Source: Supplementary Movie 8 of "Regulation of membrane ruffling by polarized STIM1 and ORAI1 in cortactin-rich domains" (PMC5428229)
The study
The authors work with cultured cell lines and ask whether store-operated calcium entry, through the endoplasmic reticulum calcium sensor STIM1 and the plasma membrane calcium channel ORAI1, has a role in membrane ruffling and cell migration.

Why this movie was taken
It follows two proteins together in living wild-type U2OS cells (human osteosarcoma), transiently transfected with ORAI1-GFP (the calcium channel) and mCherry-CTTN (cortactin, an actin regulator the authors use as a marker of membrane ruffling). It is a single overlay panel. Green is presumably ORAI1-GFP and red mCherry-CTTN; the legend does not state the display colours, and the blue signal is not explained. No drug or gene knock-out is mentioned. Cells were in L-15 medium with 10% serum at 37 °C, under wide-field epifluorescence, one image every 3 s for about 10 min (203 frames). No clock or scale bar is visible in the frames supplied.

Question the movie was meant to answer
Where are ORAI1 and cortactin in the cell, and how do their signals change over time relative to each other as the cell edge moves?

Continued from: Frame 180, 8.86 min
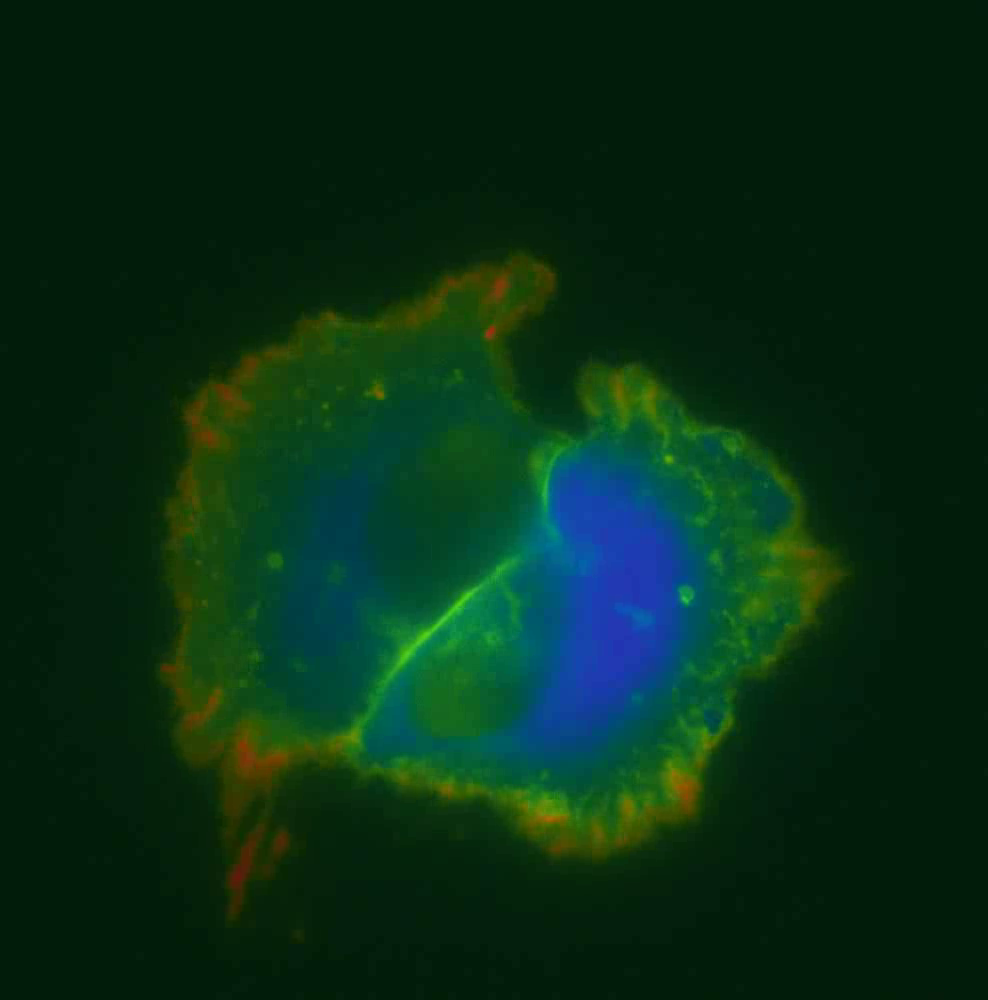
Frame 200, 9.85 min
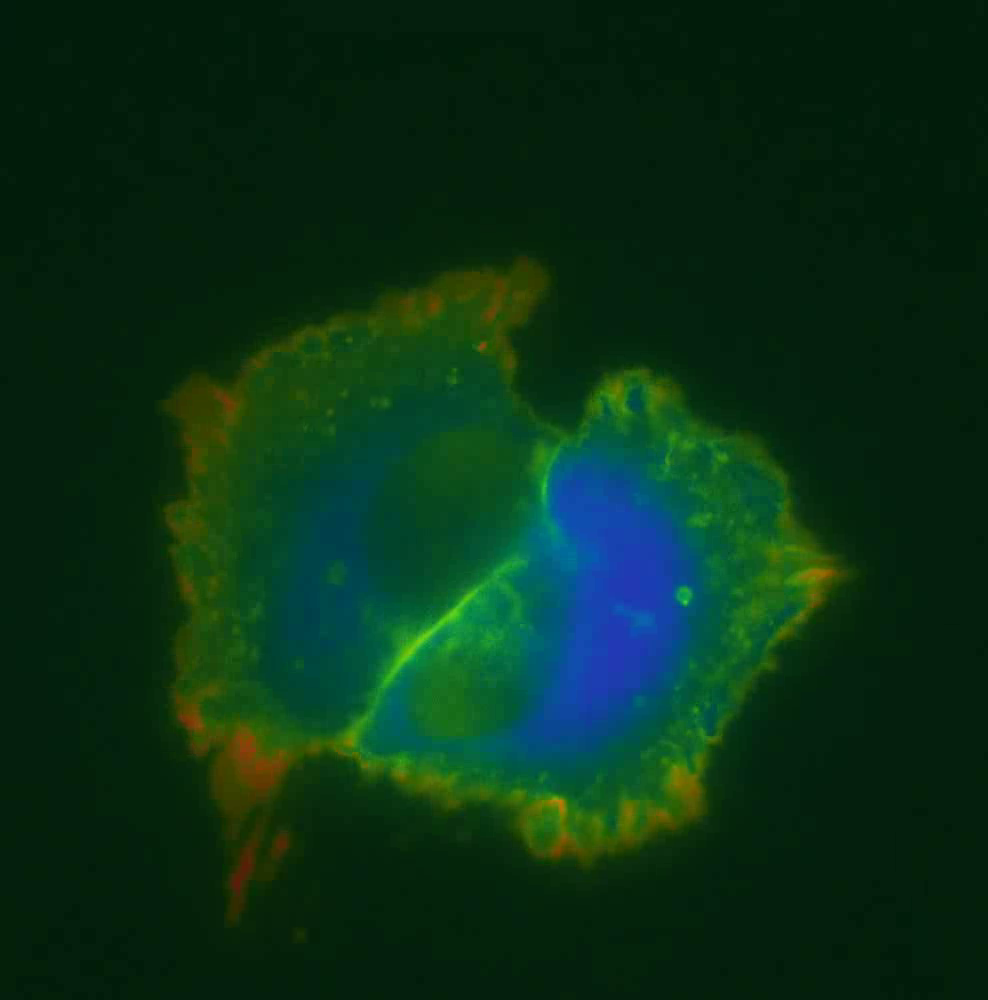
Both cells are still recycling their edges, closing some cortex-poor pockets while new folds form elsewhere. In the smaller cell, the pocket along the upper outer margin gradually fills with ORAI1-positive puncta and loses its distinctness by 9.85 min, consistent with bleb recovery. Its upper parallel folds open around a new pocket from about 9.36 min, and a cortactin ring closes in the lower ruffles by about 9.8 min, with ORAI1 spread across its middle. An earlier ring there vanished, so this may again be a looped fold. The spot that had sat behind the upper ruffles since 1.9 min lies at the end of an ORAI1-bearing strand and fades in both channels from about 9.4 min, perhaps by tubulating, rejoining the surface or leaving focus.

The larger cell's main new protrusion is at the base of its trailing streaks, where the cortactin focus widens into a broad fan by 9.85 min with little ORAI1 gain; branched actin is probably driving a new sheet along old fibres. It also pushes out a lobe at its upper outer corner from about 9.5 min. The focus at the base of its upper protrusion shrinks to a small spot moving inward, its cortactin falling as ORAI1 rises, the third such sequence along that margin. Its first internalised cluster dwindles to small spots. ORAI1 and cortactin thus share active margins, while cortactin foci come and go more independently.

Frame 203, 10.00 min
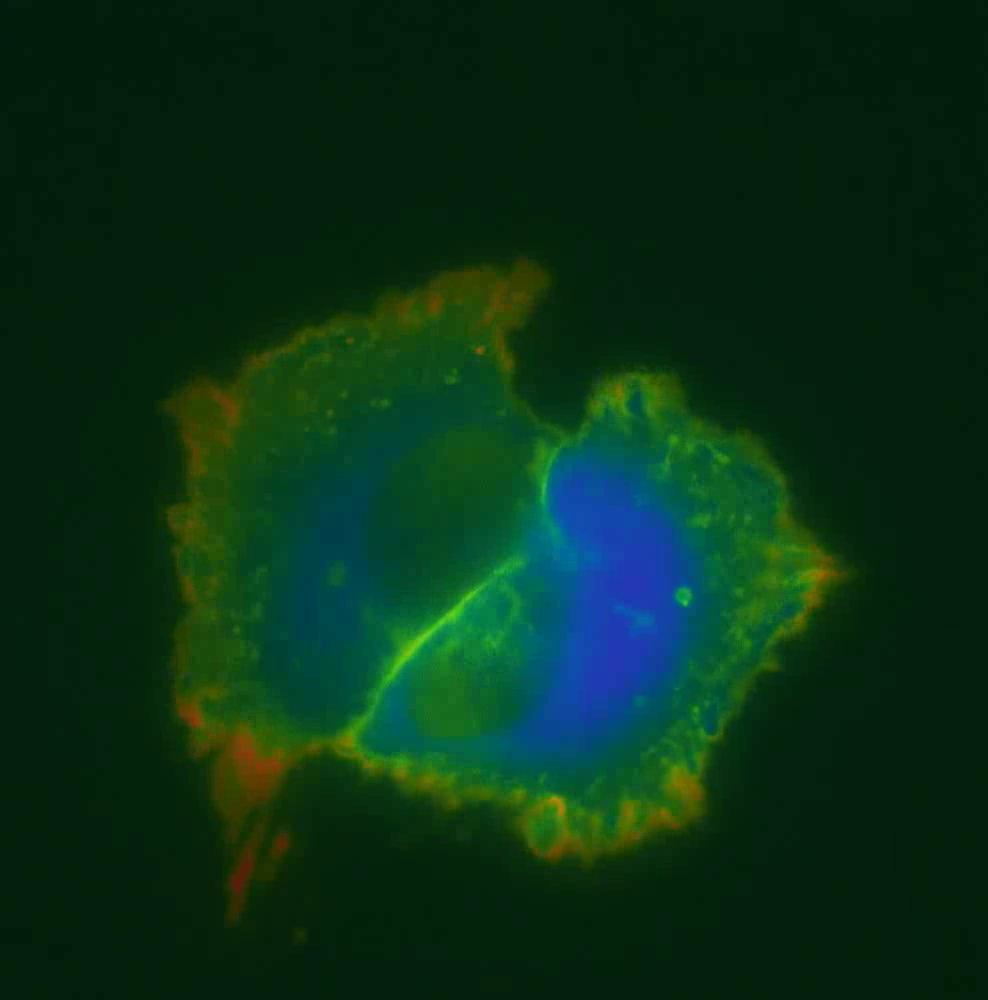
Over these last nine seconds the cells largely hold the edge architecture they had, as expected when ruffles here take tens of seconds to build or collapse. The smaller cell keeps the pocket among its upper folds and the cortactin ring in its lower ruffles, with ORAI1 across the middle. That ring has been closed for well under 20 s, too short to tell a closing macropinosome from a looped fold. The cortactin-rich ridges at its outer point look slightly weaker and the small scallops along the larger cell's upper edge are less distinct, which could be early ruffle flattening, but one step this short cannot establish a loss. The larger cell's cortactin fan at the base of its trailing streaks stays broad.

The newest cortactin spot near the larger cell's upper protrusion keeps moving inward, now with ORAI1 at the same place; its fate is unresolved. The smaller cell's oldest ring keeps ORAI1 with almost no cortactin left, so the channel outlasts cortactin there. The contact differs: it still carries strong ORAI1 but also a clear, weaker line of cortactin, so it is no longer cortactin-poor. Whether ORAI1 conducts calcium at the active edges cannot be read from this movie.

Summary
Two U2OS cells held their position for ten minutes while continually rebuilding their free edges. Branched actin, marked by cortactin, probably drove thin protrusions that folded, spread or collapsed over tens of seconds. Cortactin foci came and went: at the larger cell's upper corner at 1.0–1.2 min, along its upper margin by 2.6 min, at its lower corner near 7.1 min, and at the base of its trailing streaks from 8.4 min, where a broad fan had spread by 10.00 min. ORAI1 occupied the same margins, as expected of a plasma membrane channel, and also lined the cell–cell contact throughout. That contact shifted only slightly toward the smaller cell, its upper end curving between about 3.9 and 7.7 min, and its cortactin line strengthened.

From about 4.3 min the smaller cell also opened cortex-poor pockets, some of which refilled with ORAI1 and cortactin, consistent with bleb recovery. Three times, cortactin-rich spots left the larger cell's upper margin and moved inward, from about 3.0, 4.2 and 8 min, and ORAI1 became evident in them later, suggesting uptake. By 10.00 min both cells were still ruffling, without obvious net migration.

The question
The movie answers this partly. ORAI1 and cortactin share the ruffling margins from 0.00 to 10.00 min, and both mark the folds at 6.44 min in the smaller cell. They do not always change together: the larger cell's cortactin foci at 1.2, 2.57, 6.44 and 8.86 min lack matching ORAI1 rises, and the oldest vesicle-like spot carries both proteins early, with cortactin peaking near 3 min and almost gone by 10.00 min while ORAI1 stays. ORAI1 lines the contact in all the frames shown; cortactin there is faint at 0.00 min but clear, though weaker, by 10.00 min. Shared location is therefore clear, but recruitment of ORAI1 to ruffles is not, because folded membrane would brighten any membrane protein in wide-field. In other work on U2OS cells, EGF enriches ORAI1 at the leading edge with cortactin (PMC7171199). Channel colours are presumed, and the overlay is compressed. The near absence of cortactin from the central cytoplasm may be display scaling, since tagged cortactin fills it in the authors' other wild-type movie (Supplementary Movie 3). This movie cannot show calcium entry or cause.

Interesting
First, the inward-moving spots show cortactin first and ORAI1 later, and ORAI1 puncta behind the larger cell's edge become about two to three times as numerous between 2.57 and 9 min. Ruffling may be internalising the channel; actin-coated macropinosomes that shed their coat are known elsewhere (PMC8590015). But the first spot regained cortactin by 6 min, so shedding is not one-way. I am fairly sure of the sequence and moderately sure of the increase, but unsure of uptake, since flattening, focus or a rising background could reveal existing puncta. Extracellular dextran with confocal imaging, with and without a macropinocytosis inhibitor, would test it.

Second, the smaller cell's pockets contain the third label but little cortactin. They could be blebs, or cytoplasm seen between folds; I favour blebs for the bulge near 4.5 min, with moderate confidence. Membrane and cortex markers in side view, plus myosin inhibition, would separate these.

Third, ORAI1 persists at the quiet contact while cortactin there rises, from about a seventh to over a third of the ORAI1 display signal. The junction may be building cortical actin, or the two membranes may be turning more edge-on; spill-over of ORAI1 signal is less likely, because the oldest ring is ORAI1-bright without cortactin. I am sure of the pattern, not of its cause. A neutral membrane marker and photobleaching recovery would test enrichment and mobility; STIM1 imaging would show whether the channel is engaged.

